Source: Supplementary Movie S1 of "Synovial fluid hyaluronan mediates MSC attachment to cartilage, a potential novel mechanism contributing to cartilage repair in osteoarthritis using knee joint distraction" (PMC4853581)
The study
The authors study mesenchymal stromal cells (MSCs) that live in human joint (synovial) fluid, and ask how hyaluronan (HA) in fluid from osteoarthritic or rheumatoid joints affects their attachment to plastic and cartilage.

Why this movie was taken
It belongs to a red blood cell (RBC) exclusion assay. Adherent MSCs are kept overnight in medium containing synovial fluid (the text cites the movie for osteoarthritic fluid; the percentage used is not given), then covered with fixed RBCs that settle under gravity. An HA coat around a cell is invisible itself, but keeps RBCs away from the cell. Hyaluronidase, an enzyme that digests HA, is then added. The time-lapse is grey-scale transmitted light with no fluorescent marker, a single panel. Black outlines and the label "Hyaluronan Coat" were added by the authors. It covers up to 70 minutes after enzyme addition; frame interval and scale are not given, and many frames of the file are repeats.

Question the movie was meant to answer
Does adding hyaluronidase affect the RBC-free area around each MSC, and if so, how and over what time?

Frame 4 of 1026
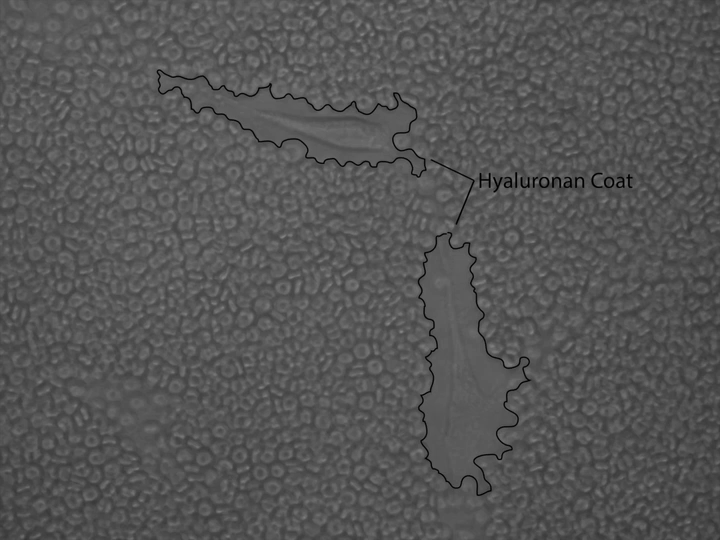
Two adherent mesenchymal stromal cells are holding a dense layer of settled red blood cells away from their surfaces, which is what an intact pericellular coat should do. Hyaluronan is a very long, highly hydrated, negatively charged polysaccharide. In other cells, it is held at the membrane by receptors such as CD44 or by the synthase that extrudes it, forming a swollen gel too soft to see but able to exclude particles as large as red cells. Here the coat could be made by the MSCs, taken up from the synovial fluid, or both; this movie cannot separate these sources.

The fixed red cells are inert probes, seen as discs and edge-on rods packed over the plastic. They stop at the authors' outlines, leaving clear the spindle-shaped body of one MSC, a margin beside it, and an elongated zone around the second, fainter cell. The clear zone therefore includes cell body as well as coat, and its scalloped edge partly reflects individual red cells pressing against it.

Hyaluronidase will cut the chains. If hyaluronan supports the barrier, red cells should move inward, first across the margins and perhaps over the cells themselves. At this point, both zones are essentially free of red cells.

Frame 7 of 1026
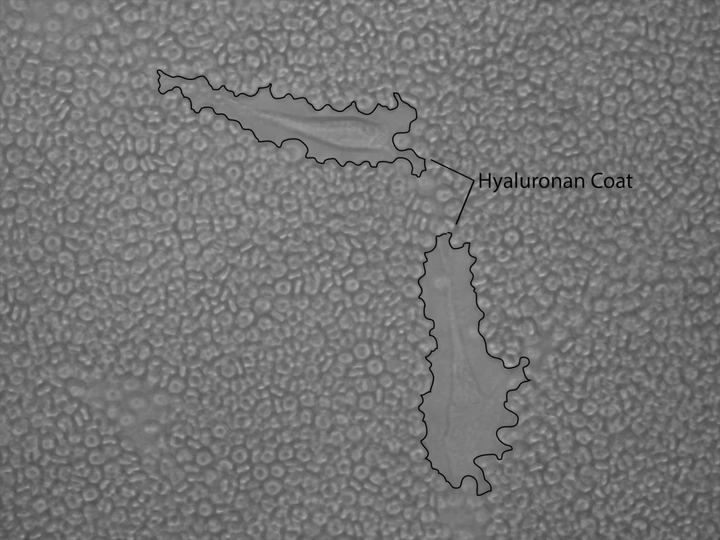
The coats of both mesenchymal stromal cells are still holding the red cells off, and nothing in the system has visibly changed. The same red cells sit in the same places and orientations along each boundary. The only one inside a clear zone is a blurred disc over the upper arm of the second MSC, out of focus as if it rests on top of the coat or cell rather than beside it. The overall brightening is a fade-in of the video, not a change in coat or cells.

The stillness tells us little about the enzyme, since these few frames may be repeats of a single time point. They therefore serve as the starting reference: because the fixed red cells cannot crawl, later inward movement would need gravity, fluid flow or motion of the MSCs to carry them. Loss of the barrier would be the best explanation if red cells advanced around both MSCs while the cell bodies stayed in place.

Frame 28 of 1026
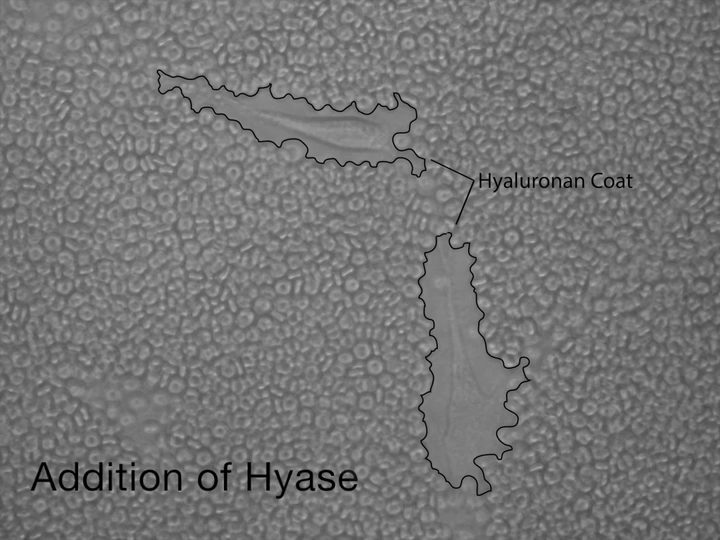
The authors' caption now marks the addition of hyaluronidase, but both MSC coats still exclude red cells exactly as before. The individual red cells along each border and across the plastic keep their positions and orientations. Adding fluid would probably nudge at least some loosely settled cells, so this is most likely still the pre-enzyme image, and it says nothing yet about how quickly the coat responds.

Once the enzyme arrives, it must diffuse into the gel and cut each long chain. A chain still anchored to the cell can keep holding water after a few cuts, so the barrier may weaken gradually rather than vanish at once.

Away from the two outlined MSCs, a small patch holds sparse, blurred red cells. They probably rest above the focal plane, perhaps on another cell or its coat, so this unmarked patch is also worth following.

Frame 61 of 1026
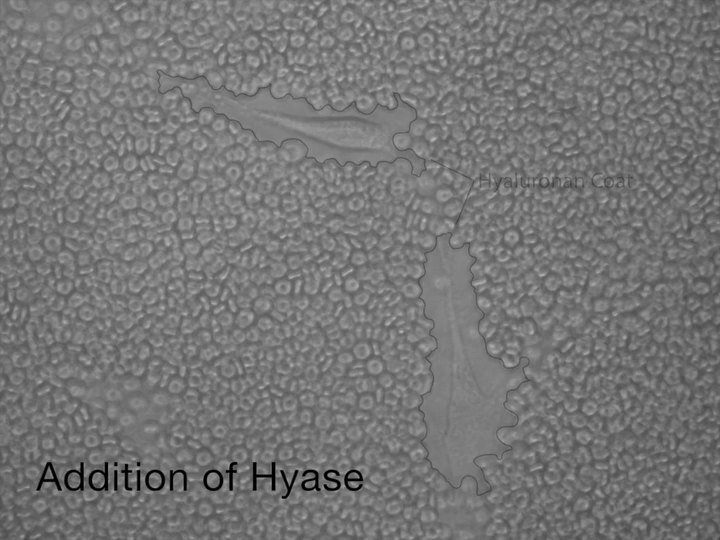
Both MSC coats are still holding off the red cells, with no visible response to hyaluronidase. As the authors' outlines fade, the boundary remains where they drew it: the same red cells border each clear zone, with none inside except the blurred disc that has sat over the second MSC's upper arm since the start. The barrier is therefore a property of the cell surroundings, not an impression given by the drawn line. The first MSC's spindle body looks crisper only as the annotation fades, so this is probably the overlay lifting rather than a change in cell shape.

The red cells over the open plastic and in the sparse, blurred patch also hold their positions, so this is probably still the same held image. It cannot show whether the coat is resisting the enzyme or has not yet met it. Without the outlines, any later inward step by red cells can be judged directly against the MSC bodies.

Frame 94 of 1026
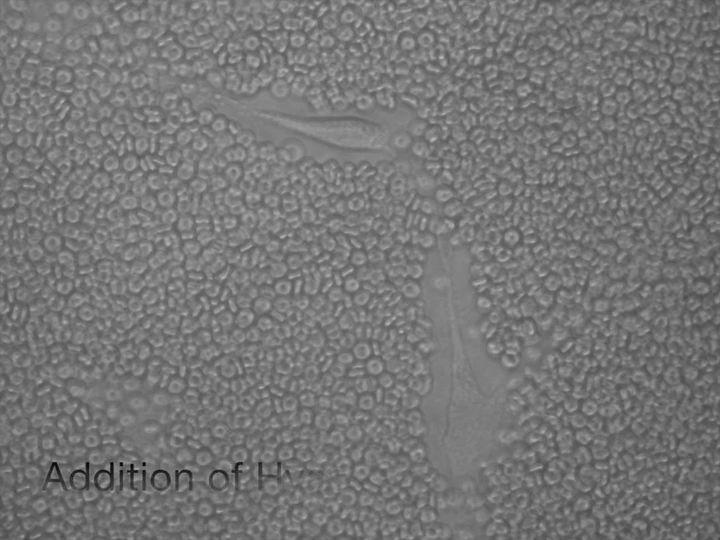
Both MSC coats are still holding the red cells off: each cell body keeps its clear margin, now with the outlines completely gone, and the packed layer has not advanced as a front. No red cell has moved, whether along the borders, over the open plastic or in the sparse, blurred patch away from the two MSCs.

Such complete stillness shows that this is still the held opening image. Even fixed red cells resting loosely on a soft support should rock a little with thermal motion or gentle flow, and fluid carrying the enzyme would be expected to nudge some of them.

The frame therefore says nothing about the enzyme. It cannot distinguish a coat the enzyme has not yet reached from one that keeps excluding red cells because early cuts leave enough anchored hyaluronan to hold the gel swollen. With no clock shown, a delay cannot be measured.

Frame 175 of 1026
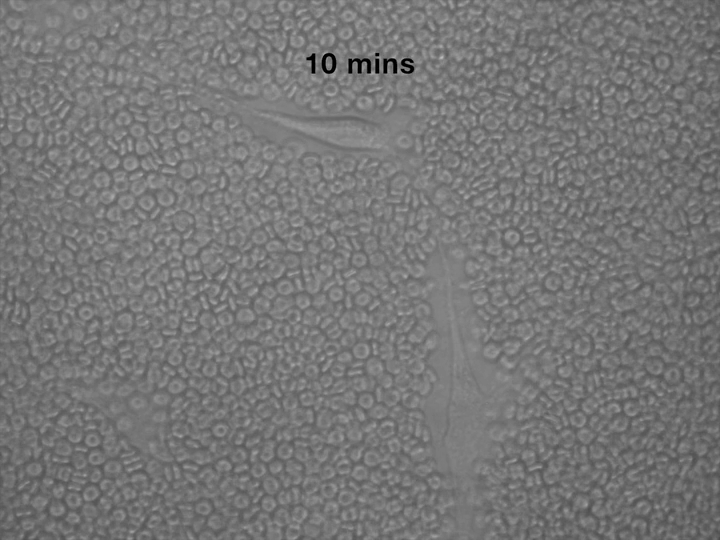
Both MSCs have begun to lose their barrier by 10 minutes after hyaluronidase on the on-screen clock, and the loss is already substantial: about a third of the clear area around the first and a quarter around the second. Red cells sit closer to the first MSC along its flanks and tapering process, and to the second along its long sides and upper arm. Both MSC bodies keep their position and shape, so cell retraction does not explain the narrower margins. Partial digestion probably leaves shorter, less crowded hyaluronan chains, a softer gel that settling red cells can press into, while enough anchored chain still blocks access to the cell surface.

Adding fluid could also have shuffled red cells, since those over bare plastic moved too. This frame is still a dissolve between the old and new images, so single red cells at the borders cannot be followed across the step. The unmarked patch now shows a clearer angular outline, probably a third adherent cell.

The opening arrangement was held until this jump, so the timing within these 10 minutes is unresolved.

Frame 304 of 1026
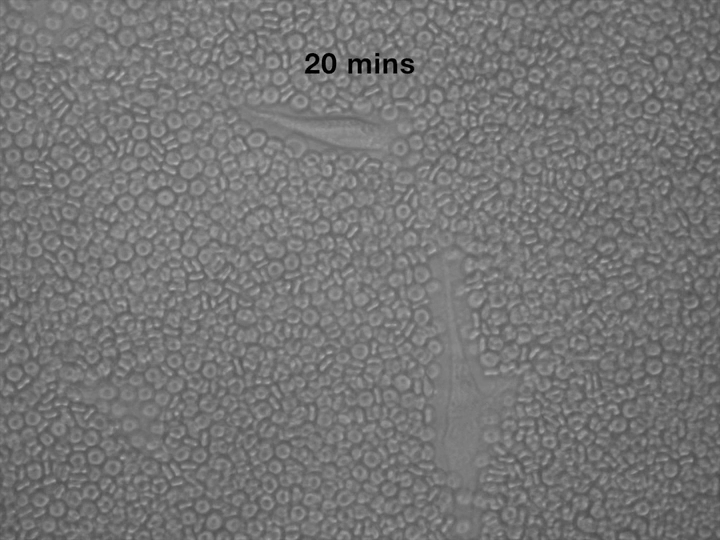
Both MSCs are losing their barrier further between 10 and 20 minutes, and red cells are closing in on bodies that have kept their position. Around the first MSC, red cells now fill much of the space beside its tapering process and crowd its blunt end, so the clear zone follows the spindle more closely. The second MSC's zone is narrower, and red cells now lie across its thin lower extension, where the barrier seems weakest. More also lie over the probable third cell.

Hyaluronidase is probably shortening chains and releasing fragments, so the gel thins and can no longer hold off settling red cells. Thin processes may be overrun first because they offer less coat and less height than the thick cell body.

The pack is still rearranging over open plastic, but continued inward movement around separate cells makes a single jolt from adding fluid less likely. Without an enzyme-free control here, slow settling could still contribute. The remaining clear area is increasingly cell body, although some margin persists.

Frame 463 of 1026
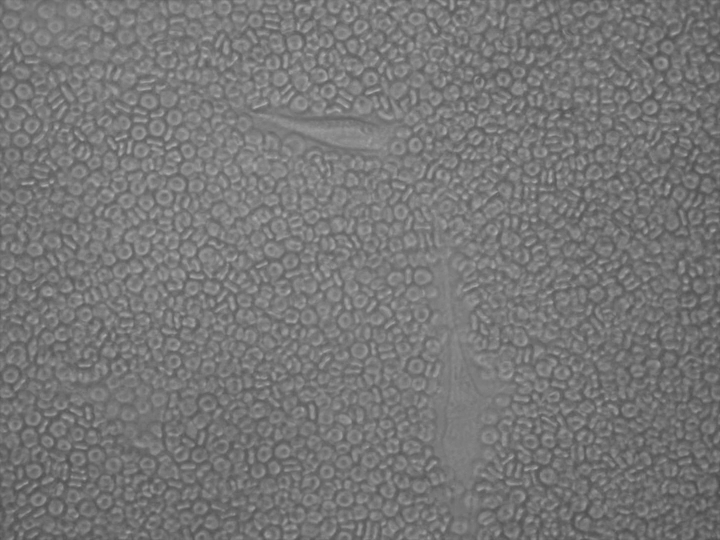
Both MSCs have lost still more of their barrier by 30 minutes, but they are no longer in step. The first MSC's clear zone has shrunk only a little further and now comes close to the shape of the cell itself, with red cells nearly against its flanks and pointed process. The change is greater at the second MSC: red cells have closed in on both sides of its narrow upper arm, and its side projection, clear at 20 minutes, is now partly covered. Even so, about half of its starting clear area remains, including a margin along the arm. Faint lines running beyond the upper arm may be a thin process.

The coat over thin regions is probably now too depleted to support red cells, while the thicker body still keeps them off through its own height, residual hyaluronan, or both. The axes of both MSCs are largely unchanged, which argues against large-scale retraction, although slight narrowing of the cells cannot be excluded.

The 30-minute arrangement appears in one step and then holds, so the movie cannot resolve the rate of loss within this interval. Continued inward movement fits progressive digestion, but slow settling remains possible.

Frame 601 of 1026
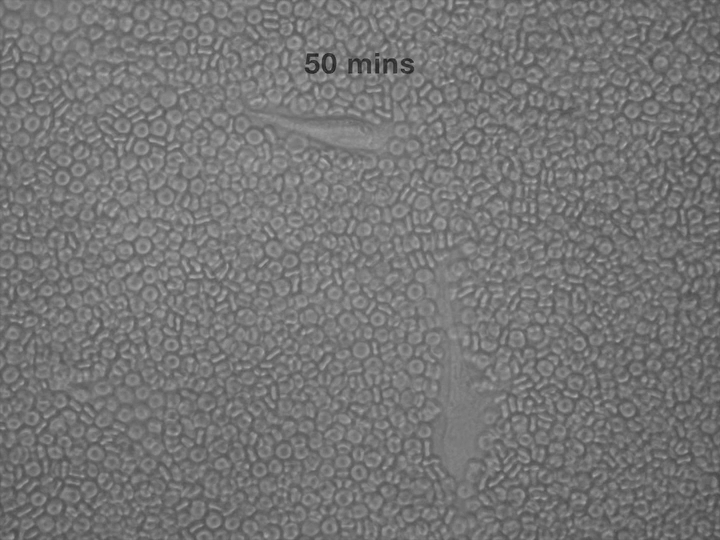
The second MSC continues to lose its barrier between 30 and 50 minutes, while the first MSC has almost nothing left to lose. Around the first, red cells already lay nearly against the body and shift only slightly, so its clear zone is now essentially the spindle itself. Around the second, red cells encroach further on the narrow upper arm and its junction with the body, cover the faint lines beyond the arm, and overlie more of the lower extension and side projection. Only the broad body stays largely clear. The probable third cell is also more covered.

The small, uneven gains suggest that most space-filling hyaluronan has gone and that cell height now probably sets much of the boundary. The broad body could still carry some residual coat. Hyaluronidase digests the coat, not the cell's adhesions, which fits both MSCs staying spread in place. Red cells still rearrange over open plastic, so continued settling and packing may contribute to these late steps.

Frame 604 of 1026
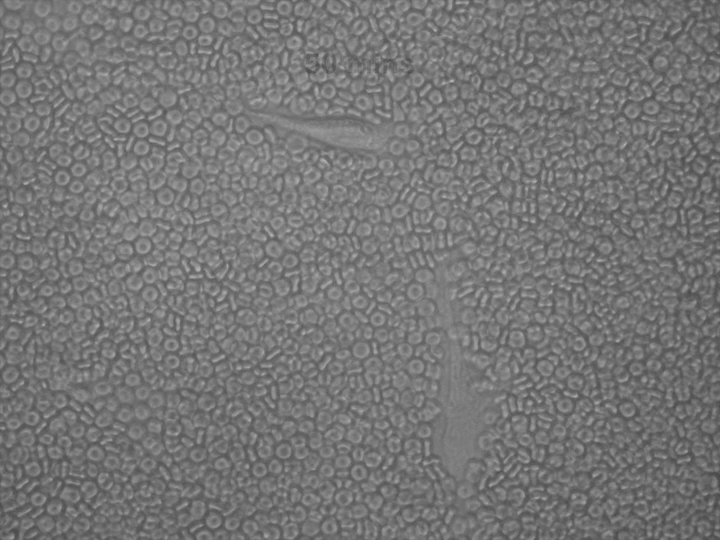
Neither MSC nor its surrounding red cells visibly changed: the same red cells line the first MSC's spindle, flank the second MSC's narrow upper arm and leave its broad body clear. Only the 50-minute label is fading, so this is almost certainly the same held image. The stillness therefore does not show that digestion has finished or that the remaining boundary is stable.

The next time point can help test what still keeps red cells off the second MSC's broad body. If residual hyaluronan is doing so, further digestion should let red cells move onto that body, as they already have over its thinner extensions. If the cell's own height is responsible, the boundary should stay close to where it is now, although an enzyme-resistant remnant of coat could look the same.

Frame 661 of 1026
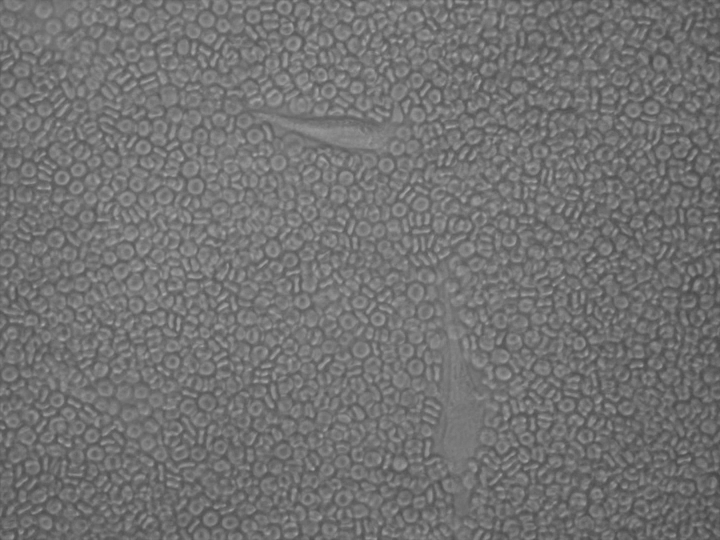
The second MSC loses another part of its barrier after the 50-minute image, while the first stays at its end state. Red cells close in along both sides of the second cell's body, and the side projection is no longer visible as a clear area. The upper arm narrows to a thin strip, so the ragged clear zone becomes a smoother, tapered spindle. The first MSC keeps its shape, with the same few red cells at its blunt end. The probable third cell is now almost hidden.

The broad body therefore gives a split answer: its edges were still yielding, probably because residual hyaluronan held red cells off there, while its core stays clear, as expected if cell height excludes them. My earlier suggestion that height already set much of this boundary was premature for the second MSC. Modest narrowing of that cell, or retraction of its projection, could contribute, as could continued settling. No new time is shown yet.

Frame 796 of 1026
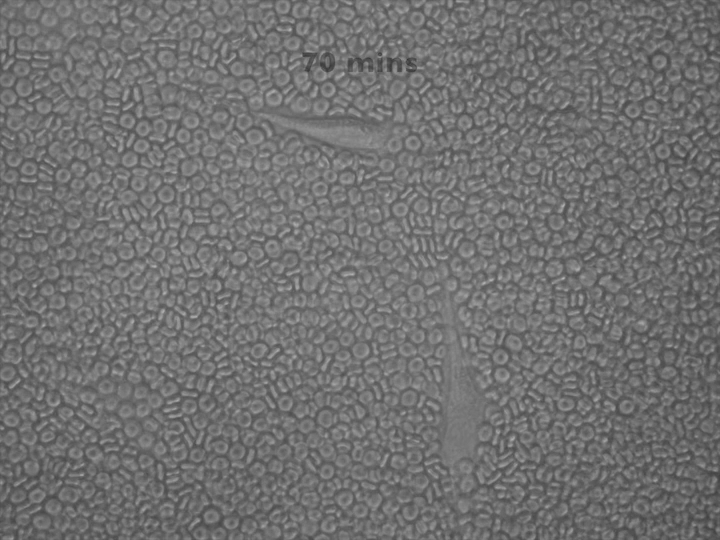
Both MSCs have nearly reached the end of the response: from 60 to 70 minutes, red cells gain little further ground, and the remaining clear zones largely match the cell bodies. The clock also dates the arrangement in my last note to 60 minutes. The first MSC's spindle is unchanged, with red cells still against its flanks and blunt end. At the second, red cells edge slightly inward along one side of the body and cover more of the lower extension, but its broad core and narrow upper arm stay clear.

Most of the hyaluronan able to hold red cells off has probably been digested, leaving cell height as the main barrier; a thin or enzyme-resistant remnant would look similar. In other work on MSCs making extra hyaluronan, some coat signal did survive enzyme treatment [PMC7312511]. Both MSCs remain spread and anchored, so their attachment has outlasted visible coat loss. Red cells over open plastic still rearrange as much as in earlier intervals, without comparable inward movement at the MSCs. This favours barrier loss over general reshuffling as the main earlier cause, although no enzyme-free control is shown.

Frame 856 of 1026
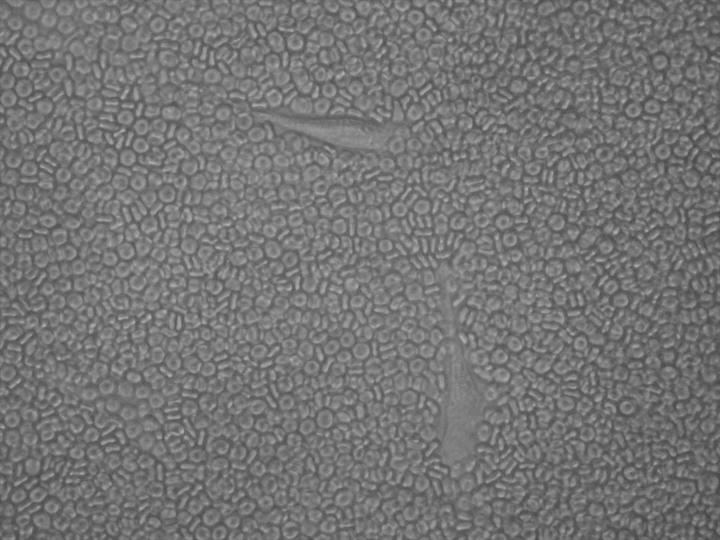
The coats of both mesenchymal stromal cells give up nothing more overall after the 70-minute image, so what is left now behaves more like the cells' own relief than a swollen gel. The clearest local change is at the second MSC, where red cells now overlie one side of the junction between its narrow upper arm and its body, leaving a thin neck and a faint strip of arm above. Red cells at its lower end reshuffle, while its broad core stays clear. The arm is probably too thin to keep red cells off once hyaluronan has gone.

The first MSC keeps its spindle. Red cells reshuffle at its blunt end, exposing a little more of the tip rather than covering it, so not every late shift is inward. Red cells over open plastic also rearrange, and random repacking could explain such small changes. Both bodies remain spread and in place. This frame shows no clock, so the added time is unknown.

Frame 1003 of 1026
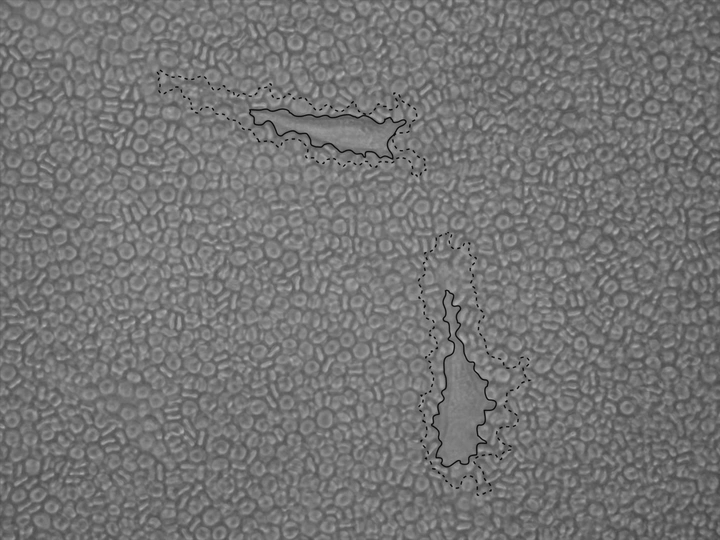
Neither MSC has lost more coat since the last note: the red cells keep the same arrangement, so this is a held image on which the authors have drawn their comparison. The dashed line repeats the starting boundary and the solid line marks what remains clear. Red cells now fill the band between them around both MSCs. By these outlines, the clear area has fallen to about a third of its starting size at both cells, roughly 37% at the first and 33% at the second, with the largest losses around the thin ends and the side projection.

Enzymatic loss of space-filling hyaluronan best explains this. It was visible at both cells by 10 minutes, nearly complete by 30 at the first and by 60 at the second. The band is not a pure measure of coat, because thin cell processes may lie beneath its red cells, and no enzyme-free control is shown.

The solid line keeps the second MSC's arm joined to its body by a narrow neck, which fits red cells crowding that junction without closing it. Both cells remain spread, so adhesion has outlasted most of the coat.

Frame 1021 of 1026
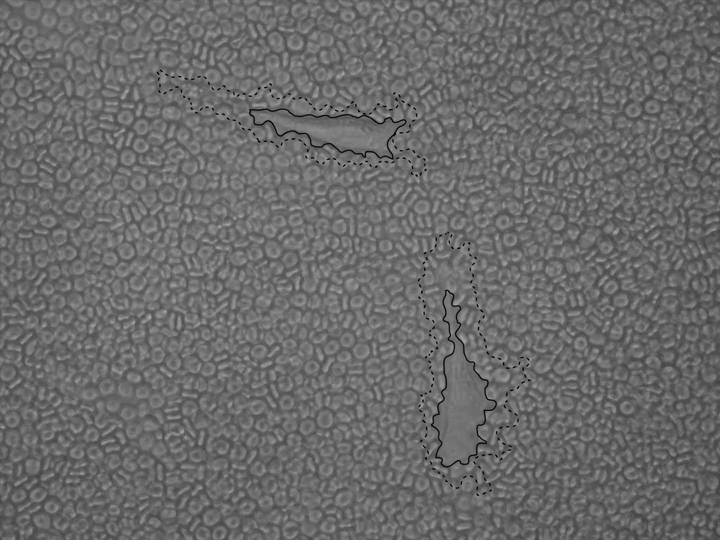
Neither MSC nor its surrounding red cells changed: the same discs and edge-on rods line both solid outlines and fill the bands out to the dashed ones, and the slight dimming is the video fading out. This is still the held final image, so its stillness cannot show that digestion has stopped or that the remaining boundary is stable.

The movie therefore ends with both MSCs still spread in place but stripped of most of the barrier that kept red cells away. That fits an enzyme that cuts space-filling hyaluronan while leaving established adhesions holding. It does not show whether the coat helps or hinders attachment, because both cells had adhered before the enzyme was added. Whether the last clear zones are bare cell body or include a thin, resistant remnant also remains open; a stain for hyaluronan and an enzyme-free control would be needed to settle that and to exclude slow settling.

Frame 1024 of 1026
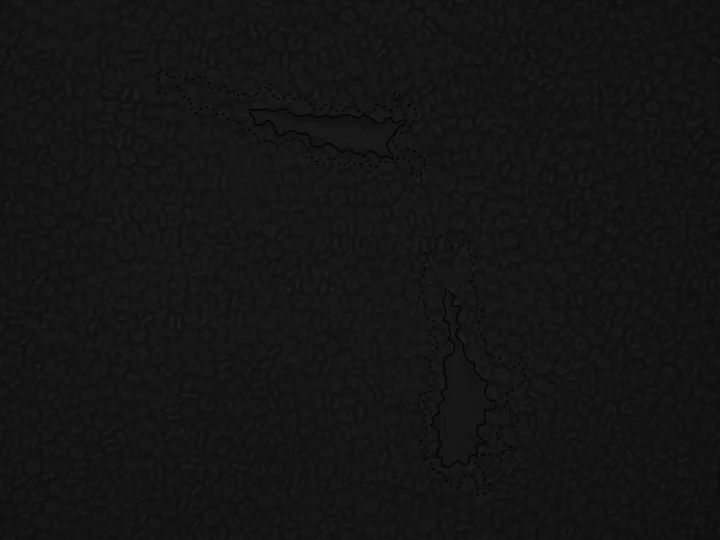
Neither MSC nor its surrounding red cells changed: the darkening is the video fading to black over the held final image, and the red cells still discernible keep their places around both outlined cells. It adds no time point and says nothing about cell health or further digestion.

The answer to the movie's question therefore rests on the earlier time points. Around both MSCs, red cells moved inward after hyaluronidase, beginning within 10 minutes and nearly finishing by about 30 at the first cell and 60 at the second, while the cell bodies stayed spread in place. The most likely cause is that cutting hyaluronan chains collapsed a swollen gel that had been holding red cells off. With only two clearly outlined cells and no enzyme-free control shown, this movie supports that reading but cannot prove it alone.

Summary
Adherent MSCs carry a soft, hydrated hyaluronan coat that settled red cells cannot enter, so a clear margin surrounds each cell body. At the start, two outlined MSCs had wide clear zones; sparse, blurred patches of red cells probably marked a third cell and perhaps a fourth at the edge of the field. Hyaluronidase probably cut the chains until the gel could no longer hold red cells off. By 10 minutes the first MSC had lost about a third of its clear area and the second about a quarter. By 30 minutes red cells lay nearly against the first MSC, which then changed little. The second still had about half its clear area and kept yielding until about 60 minutes: red cells covered its thin extensions, then closed in along its broad body. Little more was lost by 70 minutes or in the later, untimed image. Both MSCs stayed spread in place, so attachment outlasted most of the coat. The remaining clear areas are probably cell bodies too tall for red cells to cover, perhaps with residual coat.

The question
Yes: after hyaluronidase, the RBC-free area shrank around both outlined MSCs, starting within 10 minutes. It fell to about a third of its starting size (roughly 37% at the first MSC, 33% at the second), nearly finishing by about 30 minutes at the first and 60 at the second. Frames 4 and 94 show the starting zones (still the opening image), frames 208, 304, 441, 601 and 674 the progressive loss at 10, 20, 30, 50 and 60 minutes, frame 796 the near-final state at 70 minutes, and frame 1003 the authors' before-and-after outlines.

The movie answers the shrinkage and its rough timing clearly, but the cause only partly. It shows no enzyme-free control, so slow settling or disturbance from adding fluid could contribute.

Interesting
1. The first MSC was down to about 42% of its clear area by 20 minutes, close to its final 37%, while the second kept about 54-61% and needed until about 60. Coats may differ between cells in thickness, crosslinking or protein content. The difference is clear, but two cells cannot establish heterogeneity. Timing many cells, then staining for hyaluronan and its binding proteins (TSG-6, aggrecan or versican), would test this.

2. Clear zones shortened most at the cells' thin ends and side projection. Coat may extend along processes, which MSCs could use to probe surfaces; in tumour cells, hyaluronan synthesis goes with more and longer filopodia [PMC7409202]. Alternatively, red cells may simply have overrun low processes. I am confident of the pattern, not the cause. Three-dimensional imaging of labelled membrane and hyaluronan would separate these.

3. Some red cells over open plastic stood in edge-on rows. Rows became more common between the opening and 10-minute images, then varied without a steady rise, so they did not track the later coat loss. Hyaluronan can stack fresh red cells into rouleaux [PMC11996927], but these cells were fixed, so settling, crowding or a change of focus could suffice. I am sure of the rows, unsure that their increase is real. Comparing MSC-free wells with and without enzyme, synovial fluid and hyaluronan fragments would test it.

